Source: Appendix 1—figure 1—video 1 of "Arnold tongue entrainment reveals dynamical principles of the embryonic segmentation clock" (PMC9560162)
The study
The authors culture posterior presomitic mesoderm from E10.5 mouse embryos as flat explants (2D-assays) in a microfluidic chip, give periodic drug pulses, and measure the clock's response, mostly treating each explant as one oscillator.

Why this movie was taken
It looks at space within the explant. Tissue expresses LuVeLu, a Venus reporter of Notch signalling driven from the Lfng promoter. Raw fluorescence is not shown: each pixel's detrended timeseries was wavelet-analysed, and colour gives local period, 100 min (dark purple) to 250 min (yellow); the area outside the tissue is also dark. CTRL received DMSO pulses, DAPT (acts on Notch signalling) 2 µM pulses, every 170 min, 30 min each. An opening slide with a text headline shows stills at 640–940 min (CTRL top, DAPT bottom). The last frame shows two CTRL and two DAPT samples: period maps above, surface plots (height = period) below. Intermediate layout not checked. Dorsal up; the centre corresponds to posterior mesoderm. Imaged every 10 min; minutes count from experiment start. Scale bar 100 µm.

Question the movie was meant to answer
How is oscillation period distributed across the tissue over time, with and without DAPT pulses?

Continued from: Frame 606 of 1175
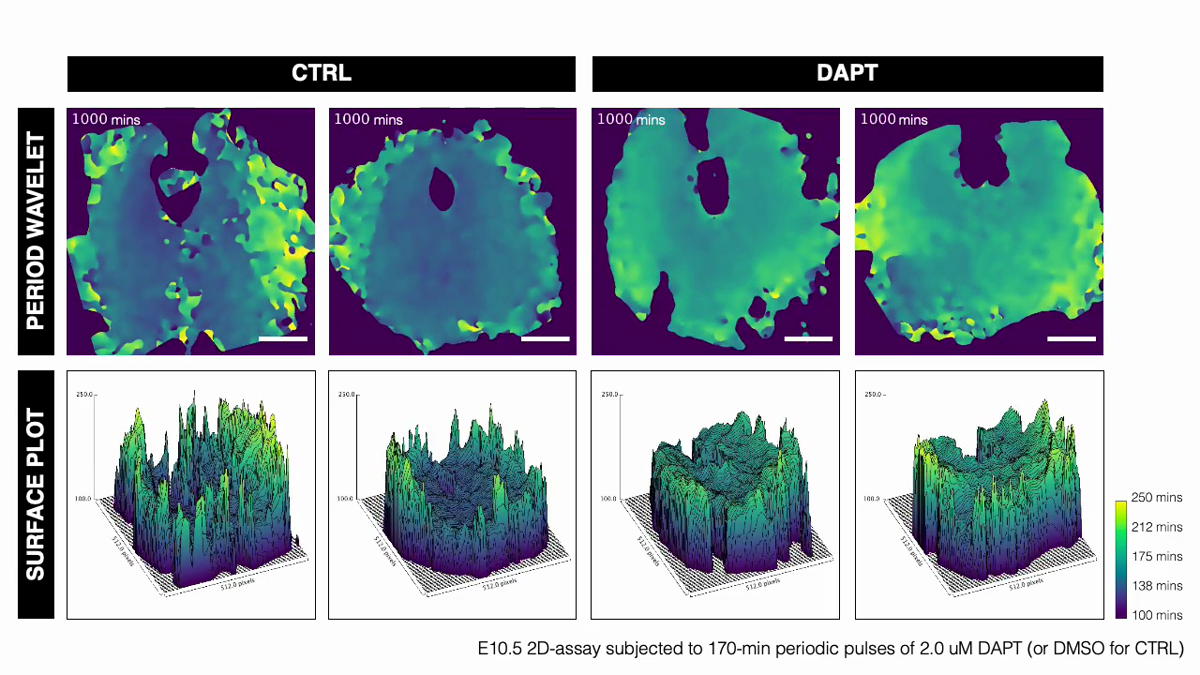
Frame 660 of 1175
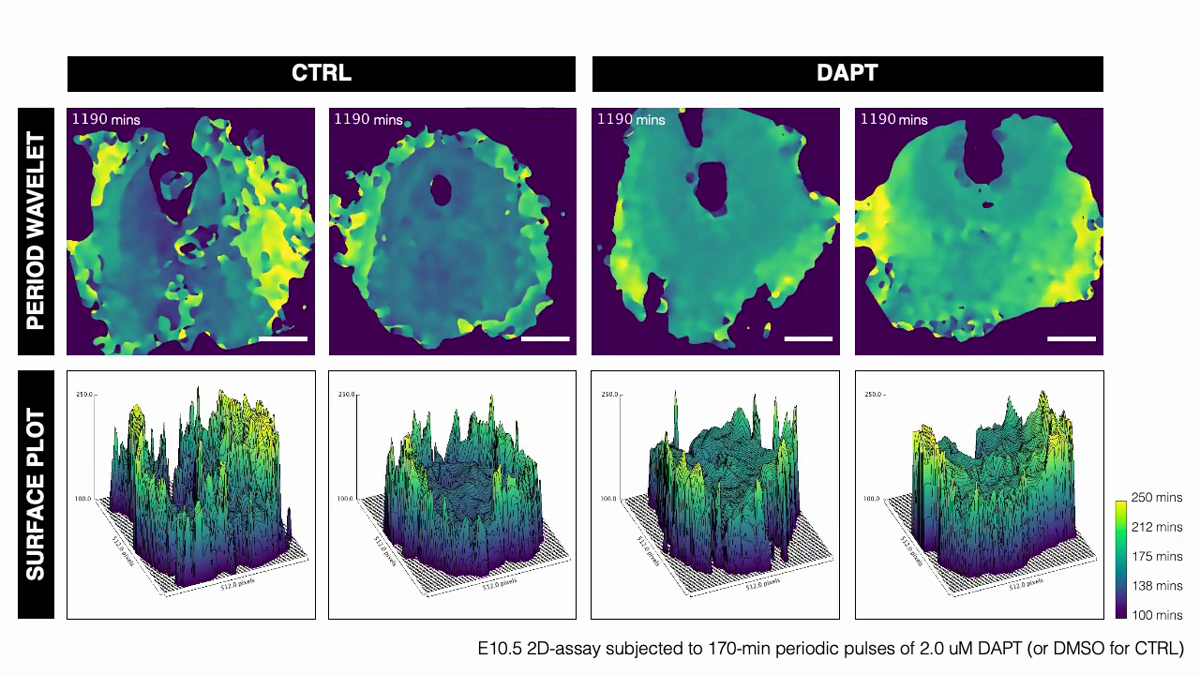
Maturation now seems to dominate the explant flanks, while interior cells hold a steadier rhythm. In the first control, cells on both flanks slow to about 220–250 min, the ceiling of the scale, so many may be ending their oscillations rather than completing long cycles. The second control's rim broadens on one side and meets an interior near 145–155 min at a fairly sharp border, as if cells there cross quickly from regular cycling to winding down.

With DAPT, the interior of the smaller explant settles into a plateau near 165–180 min, the best sign so far of a shared imposed rhythm. Its flank now reaches about 200–230 min, so its earlier milder edge slowing looks like a delay. In the fuller explant, slow flanks intensify and ventral tissue, including the former lagging patch, reaches about 185–200 min, while faster cells remain around the notch. Interior locking is thus less secure there than in the smaller explant. Measurable tissue no longer clearly spreads, and parts of the smaller DAPT explant's margin drop out.

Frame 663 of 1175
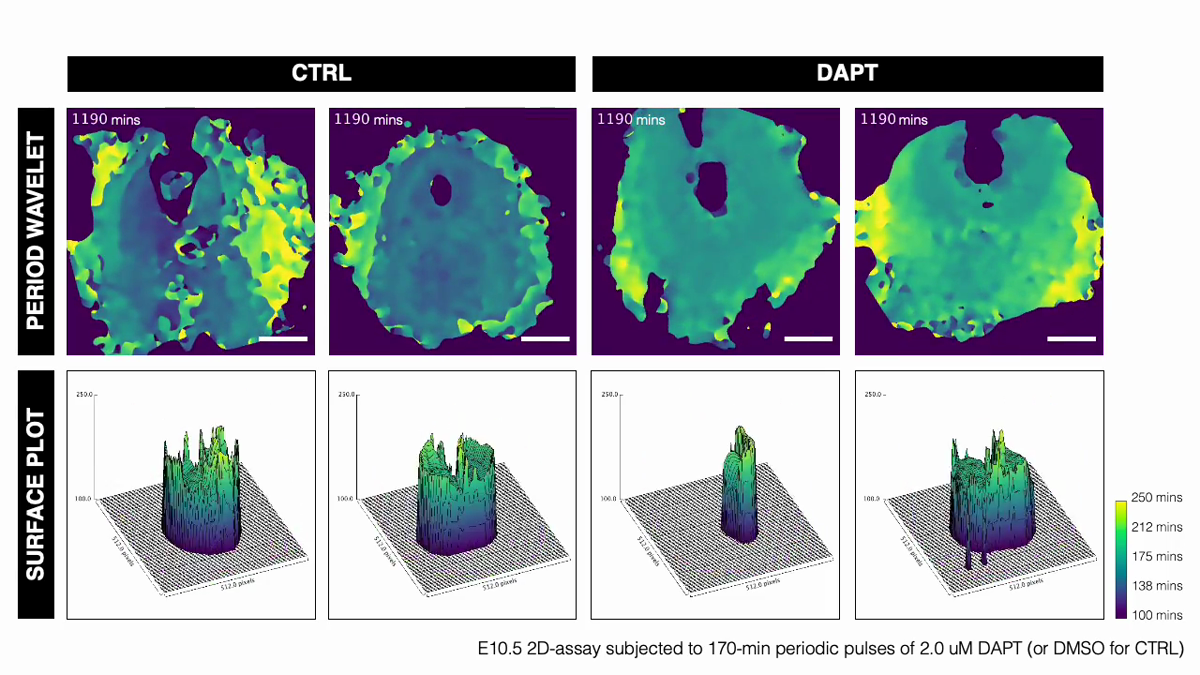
The clock itself did not advance: all four period maps stay at 1190 min. Only the surface plots change, and their small footprints match the maps from the start of the experiment, so the sudden narrowing is a replay rather than tissue collapsing or cells losing their rhythm.

Seeing both times together brings out what culture and pulsing did. At the start, the two controls and the fuller DAPT explant have interior plateaus of similar height, with tall, jagged rims, and the smaller DAPT explant has only a narrow measurable column. By 1190 min, measurable tissue is much broader, and DAPT interiors sit near 165–200 min against about 135–155 min in control interiors. That divergence from similar starting periods supports a response to the pulses, although two explants per condition remain few. Slow margins occur at both times, but the early jagged rims are the least reliable estimates, so they are weak evidence for a gradient inherited from the embryo.

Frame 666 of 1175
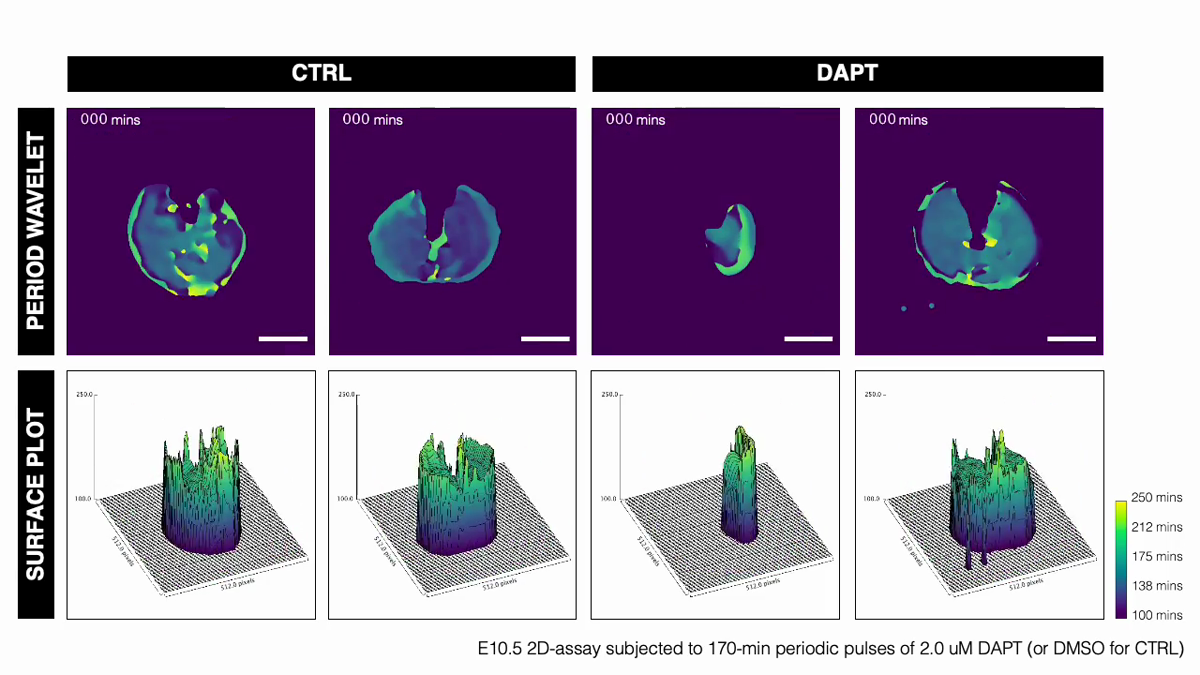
The clock has not been reset. The period maps have returned to 0 min and now match the surface plots, so the loss of the slow flanks and broad tissue is a replay, not cells recovering their rhythm.

Map and plot together sharpen one point: in the second control, many of the tallest peaks correspond to the slow midline strip and a ventral spot, while its lateral rim is smooth at about 150–160 min around a 120–140 min interior. That explant therefore remains a reasonable, though single, hint that cells keep some embryonic gradient.

The fuller DAPT explant's interior starts at about 145–160 min, slower than that control but much like the first control. This is more likely ordinary variation between explants than a drug effect, since the companion explants received no pulse before about 140 min, although wavelet values at 0 min do draw on later cycles. Either way, the spread between explants is smaller than the later control–DAPT gap, so a response to pulsing remains the better explanation.

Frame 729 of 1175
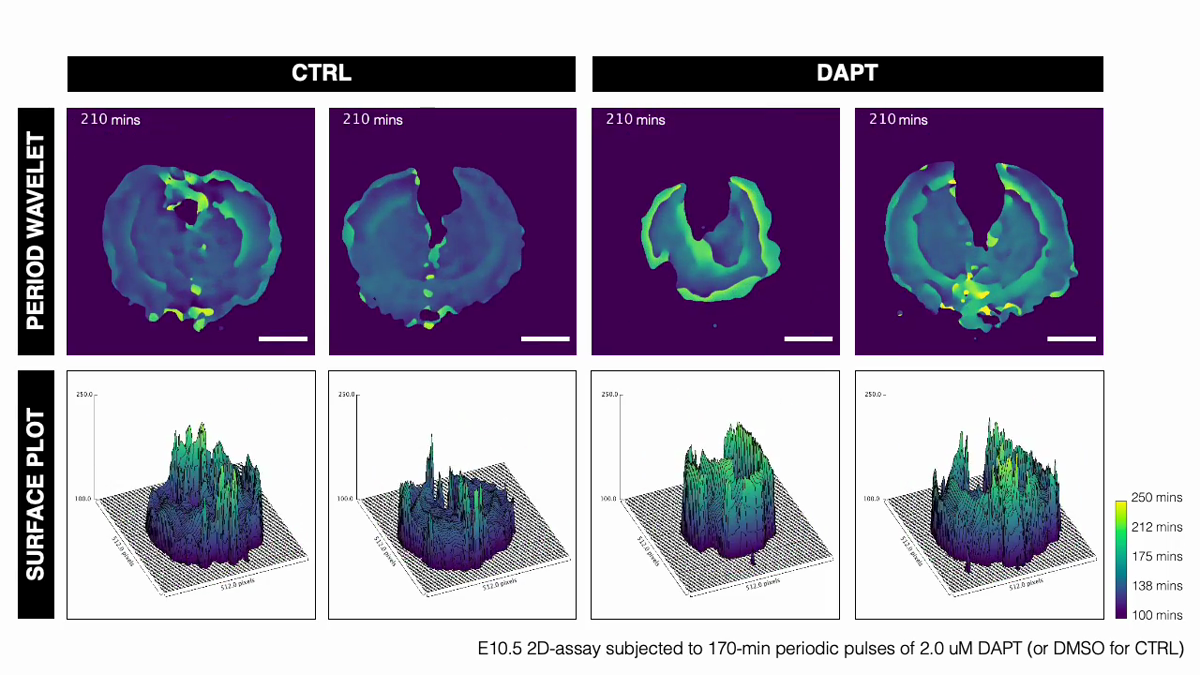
The clock is replayed from 0 to 210 min, so this is the same early interval rather than a new response, but the slow arc can now be placed against the tissue's spread. In the first control and the fuller DAPT explant, the arc's inner border lies close to the explant's outline at 0 min and stays about 110–130 µm from the centre while the tissue edge moves out to 160–200 µm, so most of the slow band occupies ground the tissue reached as it spread. Cells there may be more anterior-like and slower, but pixels that began as background and then filled with LuVeLu cells would also give unreliable periods. Neither maturation nor DAPT is therefore needed to explain the arc.

By 210 min the second control's interior forms a low, fairly even basin, with isolated spikes mainly along the midline and ventral edge, whereas both DAPT explants keep high outer walls. The abrupt drop in that control's plot by 40 min exceeds the map's change and is not safely read as cells speeding up.

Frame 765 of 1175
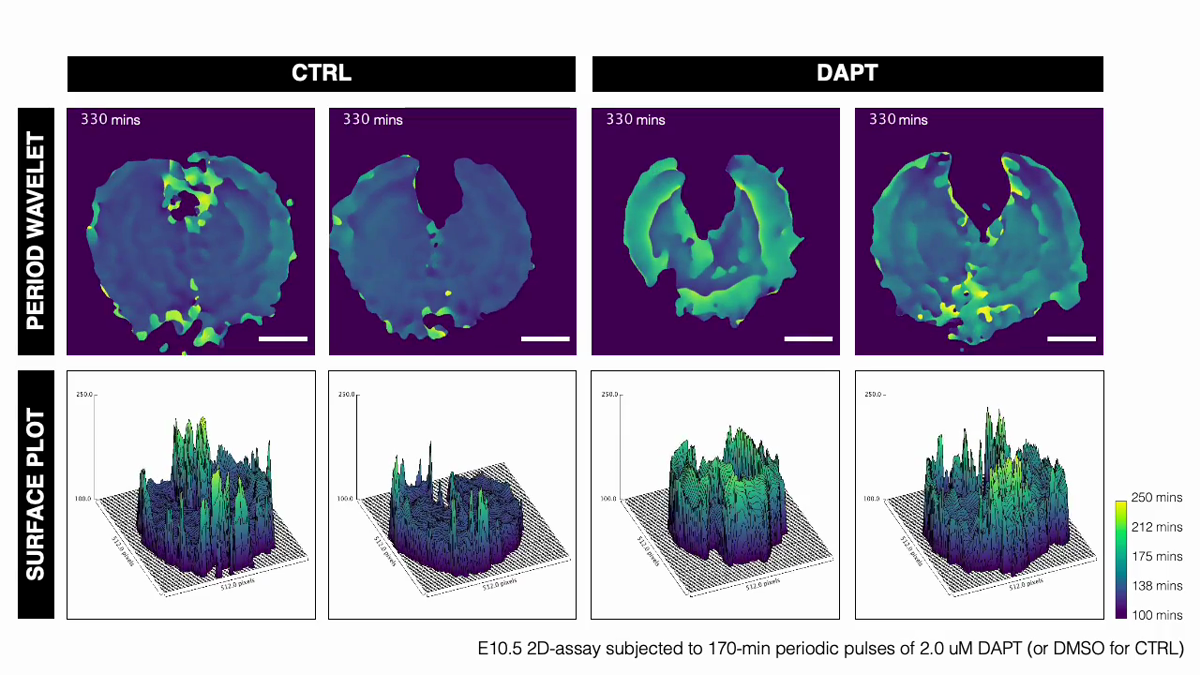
The replay continues through 210–330 min, so it is the same settling period, but it shows where the tissue changes. In the smaller DAPT explant, LuVeLu-positive tissue extends roughly 30–50 µm outward while the slow ridge stays in place and eases slightly. A maturation front would be expected to move inward or travel with spreading cells, so this fixed position strengthens the suspicion that the ridge partly reflects pixels that filled with cells during recording. Stationary, slower cells overtaken by spreading neighbours remain possible.

Inside that explant, small spots of about 170–190 min appear by 270–330 min within the fast, posterior-like region beside the ventral ridge. Posterior-like cells there may therefore be starting to respond before the fast region breaks into islands, although by the companion explants' schedule only one full pulse, and part of a second, has acted.

Control interiors stay near 130–140 min. Their remaining surface-plot peaks arise mainly from the dorsal gap, midline and ventral margin, where rhythms may be weak, and not from a smooth rise toward the lateral periphery.

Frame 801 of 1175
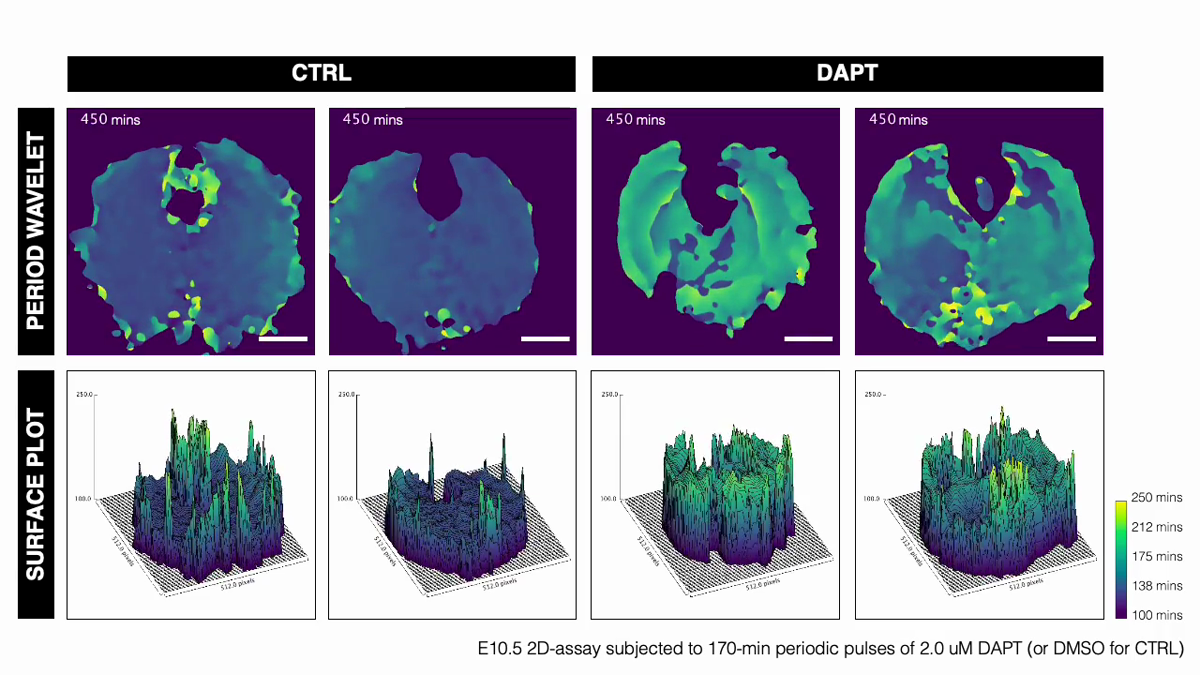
The replay covers the same 330–450 min in which the pulsed clock first splits, and the surface plots now show how. In the fuller DAPT explant, the lagging patch stays near 135–140 min while neighbouring cells rise to about 160–175 min, leaving it as a basin with a steepening wall. Those cells probably keep their natural pace rather than being sped up by the pulses. Pockets beside the notch sharpen at the same time, so tissue away from the centre also resists the drive.

In the smaller DAPT explant, the slow spots within the posterior-like region enlarge and join between about 390 and 450 min, breaking the fast tissue into islands. This strengthens the suggestion that they were the start of its response, although the wavelet could again be switching between coexisting rhythms.

The second control stays a low, even plateau near 130–140 min with a few edge and ventral spikes, so this reorganisation is not a general effect of culture.

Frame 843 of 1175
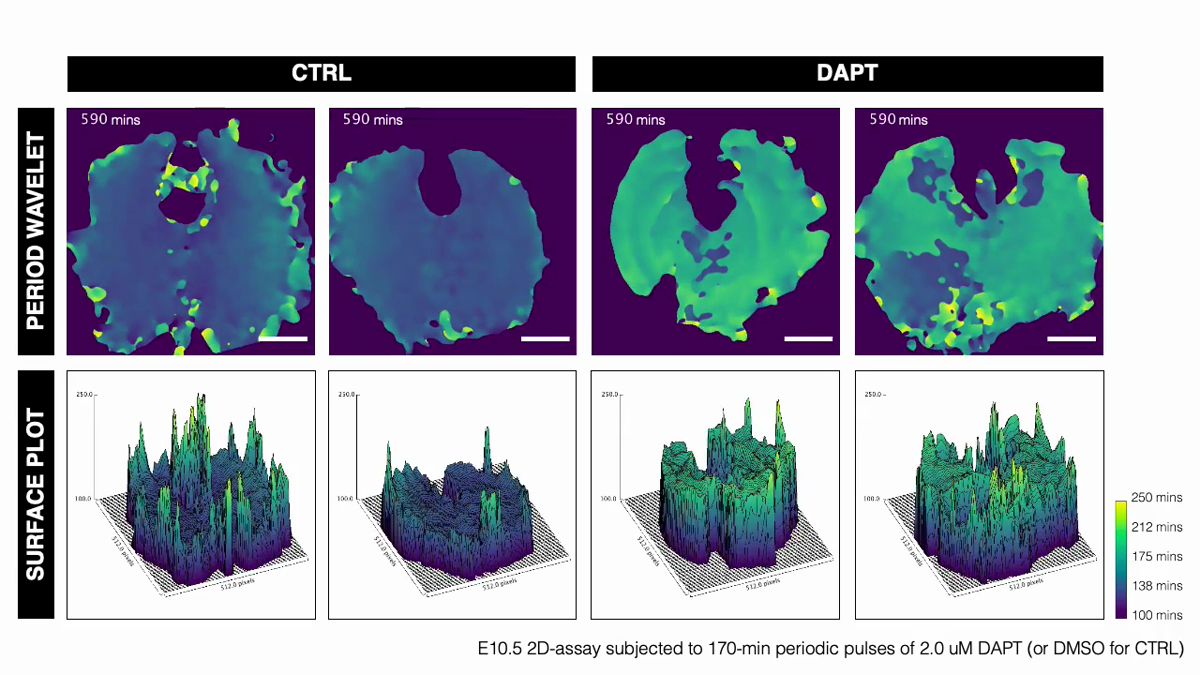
Pulsed tissue settles onto a slower rhythm during this replayed interval, 450–590 min, and the change comes mainly early. In the fuller DAPT explant, intermediate-period cells around the lagging patch slow to about 175–190 min by roughly 520 min, while the patch itself stays at 130–135 min. After that, its border moves little but grows steeper, leaving a flat basin with only small slower spots inside; the dorsal pockets shrink a little. Cells in the basins probably still run at their natural pace, but 70 min is less than half a cycle and the wavelet smooths over time, so this pause does not prove a stable boundary.

In the smaller DAPT explant, the fast islands shrink until about 520 min and then hold their area, near 130–150 min, within tissue that has become fairly even at about 175–195 min. Most cells there may now share one rhythm, but the centre is not yet part of it.

Control interiors stay near 130–145 min. The first control and the fuller DAPT explant now reach the field edge, so their outermost, probably slowest-cycling cells may go unmeasured.

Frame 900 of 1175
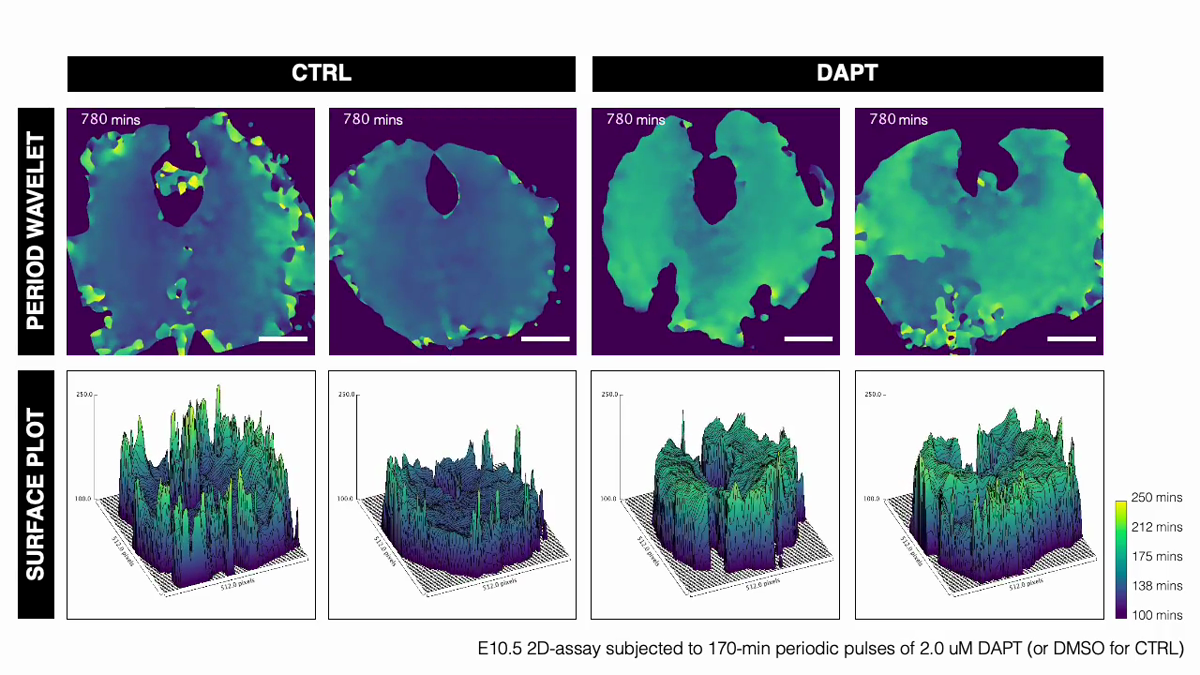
Central pulsed cells move from a split state to a graded one in this replayed interval, 590–780 min. In the smaller DAPT explant the fast islands stay distinct until about 650 min. From there to 780 min they slow from about 140–150 to 160 min, while the slower tissue between them drops from about 190 to 170 min, leaving one smooth region. The two sides converge, so this is not simply the last cells being captured by the drive. Notch coupling could be pulling neighbours to a compromise period, as mixed fast and slow presomitic cells do in other work by settling on an average frequency [PMC4752819], or the wavelet may be merging two rhythms present together.

The surface becomes a shallow bowl, with the posterior-like centre low and outer cells near 175–195 min. In the fuller explant the pockets beside the notch soften similarly, but the lagging patch, now 150–160 min, keeps part of its border.

The second control remains a low basin near 135–145 min, with only a few slow patches at its rim. One flank of the first control slows to about 185–190 min, so a gradient can form without DAPT.

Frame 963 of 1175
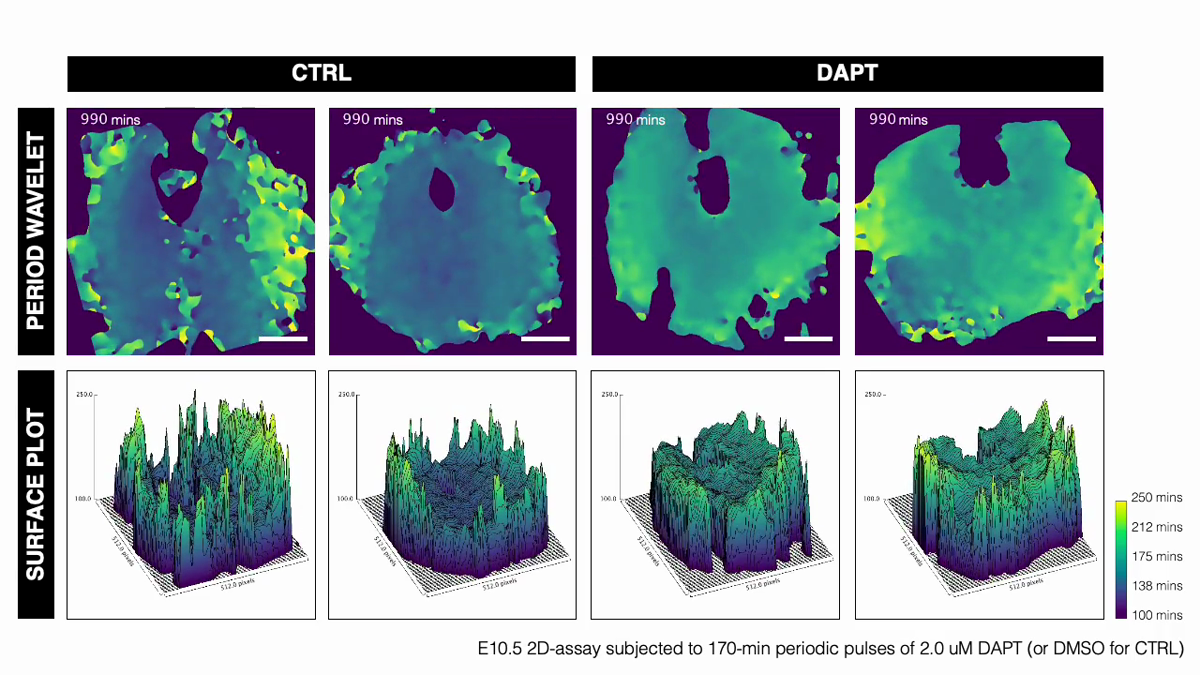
Cells at the flanks slow during this replayed interval, 780–990 min, and in the controls this now looks more like a real change of state than the early arc did. The second control's outline barely moves, yet slow patches at its rim, already present on one flank at 780 min, join into a band of about 150–190 min that by 960–990 min reaches up to roughly 90 µm into tissue previously near 140–150 min. Newly filled pixels cannot easily explain that, so maturing cells winding down their clock is more likely. The interior stays near 135–150 min.

The texture of the slowing differs. Control margins break into patches, most strongly along one flank of the first control, as if neighbours lose coherence or their rhythms weaken. The fuller DAPT explant's flanks instead slow more smoothly, to about 200–220 min, so cells there may remain coordinated while falling behind the drive. Its lagging patch fades gradually: cells there slow from about 155 to 180 min, and the border, still clear at 850 min, is nearly gone by 950–990. The smaller explant's bowl shallows as its centre slows to about 165 min, against roughly 175–195 min outside.

